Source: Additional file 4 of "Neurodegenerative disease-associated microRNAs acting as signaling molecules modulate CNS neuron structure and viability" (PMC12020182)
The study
The authors apply microRNAs linked to Alzheimer's disease to the outside of cultured mouse and human cortical neurons, and to mouse brain, and test whether neurons take them up and what they do through the RNA-sensing receptors TLR7 and TLR8.

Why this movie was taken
It belongs to the live-imaging uptake experiments. Primary cortical neurons from wild-type C57BL/6 mouse embryos, about 4 days in culture, were given unconjugated Alexa Fluor 488 NHS ester (0.78 µg/mL), the dye without any microRNA, as the control for Alexa488-labelled microRNAs. pHrodo Red Dextran (20 µg/mL), used as an endosomal marker, was added at the same time. Blue, Hoechst (nuclei); red, pHrodo Red Dextran; Alexa488 is presumably shown in green (the colours are not stated). Single panel; spinning-disk confocal, 100X objective, stacks with 0.5 µm steps, at 37 °C. One frame every 2 min for 4 h; the printed clock reads 00:00 to 04:00 (hours:minutes). No scale bar is visible. How the stacks were projected for the movie is not stated.

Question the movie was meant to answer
Over 4 h, does the dye alone appear inside neuronal endosomes or not, and how do the dye and endosomal marker signals behave over time?

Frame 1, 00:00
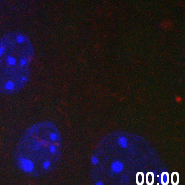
Cultured mouse cortical neurons continuously sample their surroundings by endocytosis: membrane pinches inward, captures fluid and bound molecules, and delivers them to endosomes that proton pumps acidify on the way to lysosomes. TLR7, the RNA sensor behind this study, signals from such compartments, so an extracellular microRNA would normally have to enter them to engage it. pHrodo dextran enters with the fluid and brightens as pH falls, so it reports uptake plus acidification. Alexa488 is largely pH-insensitive and should reveal dye wherever it concentrates. Here it carries no RNA, testing whether the fluorophore alone can produce endosomal signal, although an NHS ester may hydrolyse or react with protein amines.

At the start, the endocytic pathway holds almost no detectable acidified cargo. pHrodo shows one compact spot away from the nuclei, perhaps an early endosome in a neurite or adherent dextran, plus a weak streak over one nucleus and faint patches. Alexa488 forms no distinct puncta. Three Hoechst-stained nuclei have smooth outlines and the bright chromocenters of mouse interphase chromatin, clustered AT-rich satellite DNA, with no sign of apoptotic condensation. The largest, paler nucleus could belong to a glial cell. Cell bodies and neurites are unlabelled, so cell boundaries must be inferred.

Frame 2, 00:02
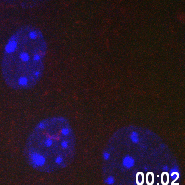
The neurons have not yet built up visible acidified cargo, which fits an endocytic pathway only minutes into loading: fluid must be internalised and its compartments acidified before pHrodo dextran brightens much. No new pHrodo puncta appear around the nuclei, and Alexa488 still forms none. Diffuse pHrodo signal nevertheless rises by about a third across the whole field, nuclei included, while diffuse Alexa488 stays level. That pattern suggests more dextran in and above the culture rather than cargo in vesicles. The compact pHrodo spot cannot be followed, because all three nuclei shifted together, a field displacement that would carry it out of view; its absence does not show transport or degradation.

Over the lower-left nucleus, the faint pHrodo streak persists but now looks forked. It could be dextran in tubular membranes above or below the nucleus, or weak signal in a nuclear-envelope fold, which the merged channels cannot resolve. Two additional chromocenters become visible in the same nucleus, so a slight focal change probably explains part of the new shape; two minutes is too short to infer chromatin reorganisation. The smooth nuclear outlines still give no sign of apoptosis.

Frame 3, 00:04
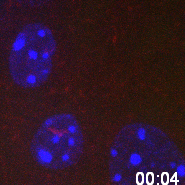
The endocytic pathway still shows no clear build-up of acidified cargo at four minutes: neither pHrodo nor Alexa488 has formed new bright puncta. What grows is the diffuse pHrodo signal, now more than half again its starting level everywhere in the field, as if dextran were still spreading through the culture medium. All three nuclei shift together again with their chromocenters in nearly the same arrangement, so this is field displacement, not cell migration.

The forked pHrodo structure travels with the lower-left nucleus and keeps its place among the same chromocenters, but its arms are redrawn: the arm that stood upright now lies flatter. It is therefore held near the nucleus without being rigid, as membrane tubules in cytoplasm above or below the nucleus, or in an envelope fold, might be. The upper nucleus shows weak pHrodo signal persisting beside its indented edge, although a stationary endosomal compartment or autofluorescence remains possible. A few faint pHrodo patches between the nuclei also seem to move with the field, suggesting attached material, perhaps in neurites or on the culture surface, rather than freely diffusing dextran. None brightens enough to show acidification.

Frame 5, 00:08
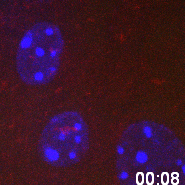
By eight minutes the neurons still have no bright pHrodo puncta and no Alexa488 puncta, so neither marker has visibly concentrated in endosomes. The pHrodo haze, however, has doubled since the start and covers nuclei and the spaces between them, while diffuse Alexa488 has not risen. That fits dextran accumulating in the medium around the cells, weakly fluorescent at neutral pH, or out-of-focus light from loading cells, better than acidified vesicles in this plane.

The pHrodo structure at the lower-left nucleus stays among the same chromocenters but turns from a sharp fork into a fuzzier, speckled band. A fold seen at a shifting focal depth could do this, since the chromocenter beneath it also looks slightly fainter; slowly remodelling membrane tubules could too, so the fold reading is not secure. The upper nucleus keeps weak signal beside its indented edge.

Some faint patches again travel with the drifting nuclei, supporting attachment to cells or substrate; others appear in single frames, too weak to count as uptake. The chromatin pattern remains interphase and healthy.

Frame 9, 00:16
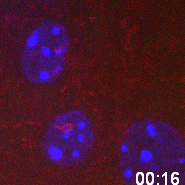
The neurons still hold no clear store of acidified cargo at sixteen minutes, and Alexa488 forms no puncta. The early, field-wide rise of the pHrodo haze is levelling off, so later gains in particular structures are easier to credit to cells. The faint pHrodo structures are dynamic. At the lower-left nucleus, the band straightens into a streak, becomes speckled, then gathers into a compact patch with a tail, withdrawing from a chromocenter it had reached while the chromocenters keep their arrangement. This weakens the fold reading and favours remodelling membrane or mobile cytoplasm over or under the nucleus, though focal shifts could contribute.

Between the nuclei, a spot brightens at 10–12 minutes, then gives way to a faint filament. Passing endosomal cargo or a process crossing focus could explain this, but it is not lasting accumulation. A thin line beside the lower-left nucleus persists from 10 minutes, possibly dextran associated with a neurite.

The upper nucleus shifts slightly farther than its neighbours, suggesting a small movement of its own beyond the shared drift.

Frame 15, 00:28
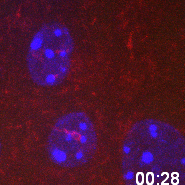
Some of the neurons' pHrodo-positive structures are gaining signal, suggesting that dextran may be reaching acidic membrane compartments, though mainly in elongated forms rather than the round puncta typical of late endosomes; mitochondria with stray dye or autofluorescence would look similar. At the lower-left nucleus, the compact patch brightens from about 24 minutes and by 28 has drawn out into a strand between the chromocenters, its tail pointing toward the thin line outside the nuclear edge. At the upper nucleus, weak signal extends inward from the indented edge from about 22 minutes, which revives the idea of cytoplasm or membranes in a nuclear groove, now one being remodelled. Between the cells, a spot at 20 minutes is followed by a filament that brightens through 28 minutes: probably cargo or dextran along a thin process, although a process settling into focus could look similar.

Alexa488 still forms no puncta, so the free dye is not visibly concentrating with pHrodo. The lower-left nucleus has begun to turn, by about 3° since 16 minutes, with its chromocenters keeping their arrangement, probably under cytoskeletal forces. The chromatin remains healthy.

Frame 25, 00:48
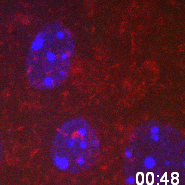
The neurons' pHrodo-positive membranes are moving and reshaping faster than they are accumulating cargo. At the lower-left nucleus, the strand almost vanishes at 32 minutes while the line just outside the nuclear edge brightens. By 34 minutes a patch is back among the chromocenters with a tail toward that edge, and it then alternately bunches and spreads. The line crossing the edge points to cytoplasm over or under the nucleus, probably with tubular endosomes sliding along microtubules. A focal shift could explain the brief loss, which is too quick and reversible to suggest degradation.

Between the cells, the filament gathers into a compact spot from about 32 minutes, stays bright to 44, then fades to a thin line by 48. Over the upper nucleus, short rods appear near the edge opposite the indentation from 36 minutes, change place from frame to frame and weaken by 48. Diffuse pHrodo patches grow slightly between the cells, perhaps from out-of-focus cell bodies or neurites.

The lower-left nucleus has now turned about 9° since 16 minutes. In the large pale nucleus, the elongated upper chromocenter resolves into two by about 42 minutes and moves away from the largest one, so that nucleus is probably tilting or deforming. Alexa488 still forms no puncta, even where pHrodo is brightest, and the chromatin looks healthy.

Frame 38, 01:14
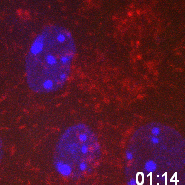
The neurons, or processes crossing the nucleus-free area right of the upper nucleus, now appear to be concentrating dextran in acidic endosomes. Two compact pHrodo puncta stand out at 66 minutes, more join them by 70, including a loose chain, and several remain at 74. They arise within haze that was already thickening, so those patches were probably cytoplasm rich in small, weakly loaded endosomes. Fusion, further uptake and proton pumping could together produce brighter, rounder compartments, although a process settling into focus could contribute.

At the lower-left nucleus, the pHrodo patch shifts around one chromocenter, then largely disperses between 70 and 74 minutes. Fainter specks gather toward the opposite nuclear edge from about 60 minutes, overlapping with the patch, so simple transfer is uncertain. A neighbouring chromocenter also blurs, hinting at nuclear tilt or defocus.

Alexa488 forms no puncta, even beside the new pHrodo spots: endosomal loading is progressing without visible dye concentration. The chromatin still looks healthy.

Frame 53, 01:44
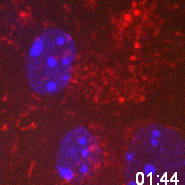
The cells are now keeping acidified cargo in stable, round compartments, as expected when endosomes mature toward late endosomes and lysosomes. In the nucleus-free area, the paired pHrodo puncta grow brighter and rounder through 104 minutes, and two spots of the chain hold nearly the same arrangement. This persistence weakens the idea of a process merely passing through focus. Continued delivery, fusion and proton pumping probably all contribute, though pHrodo alone cannot separate them.

The haze beside the upper nucleus's indented edge turns more granular, with a bright punctum at its far margin from about 94 minutes. It is probably perinuclear cytoplasm, perhaps that cell's own, filling with small endosomes.

Elongated carriers remain more changeable: a streak near the upper nucleus stands out only around 84 minutes. Over the lower-left nucleus, a patch returns by 80 minutes, stretches into a strand, disappears at 96, shows as a curved thread at 100 and is gone again at 104. These returns suggest carriers leaving and re-entering the plane rather than cargo being destroyed, though identity cannot be followed. A separate round punctum near the right-hand chromocenters persists meanwhile. The nucleus itself, having turned about 15° since 16 minutes, now turns little further.

Alexa488 forms no puncta even in the brightest pHrodo compartments, and chromatin stays healthy.

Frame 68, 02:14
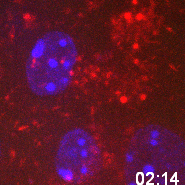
The cells are sorting their acidified cargo into fewer, brighter compartments, probably by endosome fusion and maturation, with continued uptake and proton pumping adding signal. Beside the upper nucleus's indented edge, the grainy pHrodo haze resolves from about 116–120 minutes into discrete round spots that keep brightening while the cytoplasm between them stays level. Gain confined to the spots fits consolidation or acidification of particular compartments better than a uniform rise in loading, though a focal change could sharpen them too. The punctum at the haze's far margin brightens steadily and its neighbour becomes distinct. The bright pair no longer gains; it stays together but turns and separates slightly, suggesting tethered or crowded late endosomes or lysosomes rather than long-range transport.

A spot settles in the nuclear indentation by about 120 minutes and persists, supporting a cytoplasmic pocket there. Over the lower-left nucleus, most pHrodo signal fades while specks collect just outside its edge; relocation is likely but not traceable. One spot persists near its lowest chromocenter.

Alexa488 still forms no puncta, even as pHrodo compartments fill, and the chromatin remains healthy.

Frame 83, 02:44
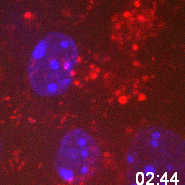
The cells now keep two populations of acidified cargo: settled compartments near the indented side of the upper nucleus, and smaller carriers that still roam. A faint spot below the indentation brightens by about 144–148 minutes and holds its place, so pHrodo puncta now line that edge, while the neighbouring cluster becomes more compact. This fits late endosomes and lysosomes gathering in perinuclear cytoplasm, where dynein commonly delivers them, though their arrival is not traceable here.

Over the upper nucleus, one spot disappears near the large chromocenter, another shifts around the lowest chromocenter until about 160 minutes, and a third overlaps the right-hand one at 164. Such mobility suggests carriers passing above or below the nucleus rather than cargo inside it, so the groove cannot explain all this signal.

The bright pair in the nucleus-free area dims unevenly while the two puncta at the haze's far margin reach their brightest. Opposite trends in one field point to differences between compartments, such as pH, cargo exchange or depth, rather than bleaching alone. From about 154 minutes a pHrodo punctum beside that pair also carries Hoechst-channel signal. Alexa488 still forms no puncta, and chromatin remains healthy.

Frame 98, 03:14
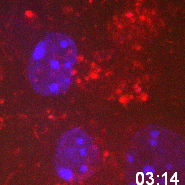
The cells are holding acidified cargo in a settled perinuclear pool while moving smaller carriers. The pHrodo puncta lining the upper nucleus's indentation and the cluster beside them keep their arrangement for 30 minutes, like late endosomes or lysosomes retained there. Below that nucleus, one punctum moves slowly toward the area above the lower-left nucleus, probably along a thin process that briefly lights up as beaded strands. Over the upper nucleus, the spot at the right-hand chromocenter is gone by 168 minutes, as expected of a passing carrier. The far cluster becomes more diffuse, and its lower punctum fades; focus or cargo redistribution could cause this.

The smaller nuclei, earlier no brighter in the pHrodo channel than their surroundings, are now filled with a smooth haze, clearest in the upper one. Leaked dextran or free dye reaching the nucleoplasm could do this. A photoproduct of Hoechst is less favoured, because its known form emits green (PMC4246133) and the Alexa488 channel shows no matching nuclear rise.

Hoechst-channel signal marks the travelling punctum, the one in the far cluster, and from about 168 minutes a spot beside the far-margin puncta that first lacks clear pHrodo and coincides with it from about 186. Basic Hoechst trapped in acidic lumens, ingested DNA or autofluorescence could explain these. Alexa488 still forms no puncta, and chromatin remains healthy.

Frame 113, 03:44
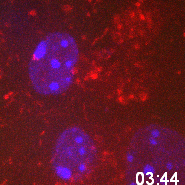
The cells keep their perinuclear store of acidified cargo while carriers move actively around it. The pHrodo cluster beside the upper nucleus's indentation holds its place and brightness, but the puncta at the haze's far margin, one of the bright pair and the isolated punctum above that nucleus dim. Cargo exchange, a rise in luminal pH, focus or bleaching could explain this; bleaching alone would not dim them so unevenly.

Over the upper nucleus, a thin strand crosses the lower edge at 204 minutes, a short carrier sits by the lowest chromocenter at 208, and fine lines follow at 214. This supports tubular endosomes in cytoplasm above or below the nucleus, probably on microtubules. A spot settles beside the large chromocenter by 218 minutes and remains. Another tubule extends toward the far cluster from 216 minutes and is still there at 224, so some tubules outlast several frames.

The Hoechst-positive punctum below this nucleus turns back, enlarges at 212–216 minutes and is gone by 220, so its movement is bidirectional. The smooth pHrodo-channel haze inside the upper nucleus strengthens while the cytoplasm around it does not. Alexa488 still forms no puncta, and chromatin remains healthy.

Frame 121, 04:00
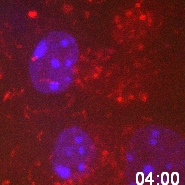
The cells end the four hours still trafficking dextran through acidic compartments, without visibly concentrating the free dye. Over the upper nucleus, a pHrodo strand crosses the lower part at 230 minutes, runs diagonally toward the right-hand chromocenter at 232–234, stretches in from a compartment left of the nucleus at 236, then lies by the lowest chromocenter at 238–240. One reorienting tubule or several successive carriers could do this, probably along microtubules in cytoplasm above or below the nucleus. The spot beside the large chromocenter stays put.

The isolated punctum above this nucleus rebrightens gradually from 226 to 238 minutes, so its earlier dimming was not irreversible bleaching or lasting cargo loss; refocusing, fusion or reacidification could explain it. The perinuclear cluster instead dims abruptly between 224 and 226 minutes and stays dim in place. The nuclei remain equally sharp, so a whole-field focus change is unlikely. The haze in the pHrodo channel now makes the upper nucleus clearly brighter than its cytoplasm.

Alexa488 never forms puncta, including where pHrodo is strongest. Fluorophore alone therefore seems insufficient for punctate endosomal signal here, although dilute uptake below detection remains possible. The chromatin remains healthy, so failing cells are an unlikely explanation.

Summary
Cultured neurons internalise fluid by endocytosis and acidify the endosomes that form, and pHrodo dextran reports both steps. At 00:00 the cells held almost no acidified cargo. Diffuse pHrodo doubled across the field by 00:08 and then rose slowly, probably dextran spreading through the medium plus out-of-focus uptake, while for the first hour distinct pHrodo marked mainly faint, changing streaks. Compact puncta appeared at about 01:06–01:14 in the nucleus-free area, within already thickening haze. From about 02:00 the haze beside the upper nucleus's indentation resolved into round spots, and by 02:44 bright compartments lined that edge and filled the neighbouring cluster. Uptake, fusion and proton pumping probably all contributed. Smaller tubular carriers kept moving over or under the nuclei, probably along microtubules. Loading did not rise steadily: compartments peaked at different times and many dimmed by 04:00, while the isolated punctum above the upper nucleus dimmed and rebrightened. Alexa488 never formed puncta. Chromatin stayed interphase-like with no condensation, arguing against overt cell death. Cell identity was not marked, so some carriers may belong to glia.

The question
The movie answers no, within its detection limit: Alexa488 dye alone does not visibly concentrate in endosomes over four hours. Its signal stays a faint, level haze from 00:00 to 04:00. At 01:14 pHrodo puncta are present without matching Alexa488, and 02:44 is the strongest test, because many bright acidified compartments still show none, even when Alexa488 is averaged over the surrounding hour. Because pHrodo loaded, failed endocytosis cannot explain the absence. In the paper's companion movies, Alexa488-labelled miR-124-5p and miR-92a-1-5p show dozens of puncta already at 00:00, and overlap with pHrodo grows strongly for miR-124-5p and peaks near the middle of the movie for miR-92a-1-5p. The contrast favours the RNA, not the fluorophore, as what cells concentrate. Limits remain: whether display and acquisition settings match is unstated, each condition is one field, and dilute dye could lie below detection.

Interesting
First, the pHrodo channel slowly fills the nuclei. The upper nucleus was no brighter than its surroundings for two hours, yet exceeds them by about a fifth at 04:00. I am confident of the change, not its cause. Leaked dextran or free dye is possible; a Hoechst photoproduct is less likely, since its known form emits green (PMC4246133) and the Alexa488 channel shows no nuclear gain. Omitting Hoechst, or omitting pHrodo, would separate these.

Second, some pHrodo puncta also carry Hoechst-channel signal, including one in the far cluster at 02:44. Acidic lumens may trap Hoechst, or the cells may have ingested DNA. I am moderately sure of the overlap, less so of its cause. DNase, or blocking acidification with bafilomycin, would help.

Third, pHrodo compartments dim out of step: the bright pair from about 02:00, the puncta at the haze's far margin after about 02:40, and the perinuclear cluster abruptly at 03:46. Cargo exchange, rising pH or depth could explain it. A pH-insensitive dextran loaded alongside pHrodo, with full stacks, would distinguish them.

Fourth, the lower-left nucleus turns about 16° between 00:16 and 01:30, then nearly stops, and in the large pale nucleus one upper chromocenter resolves into two by about 00:42 while moving away from the largest one. Tilt, flattening or cytoskeletal torque could do this; three-dimensional tracking with labelled lamina, plus cell-type markers, would test it.

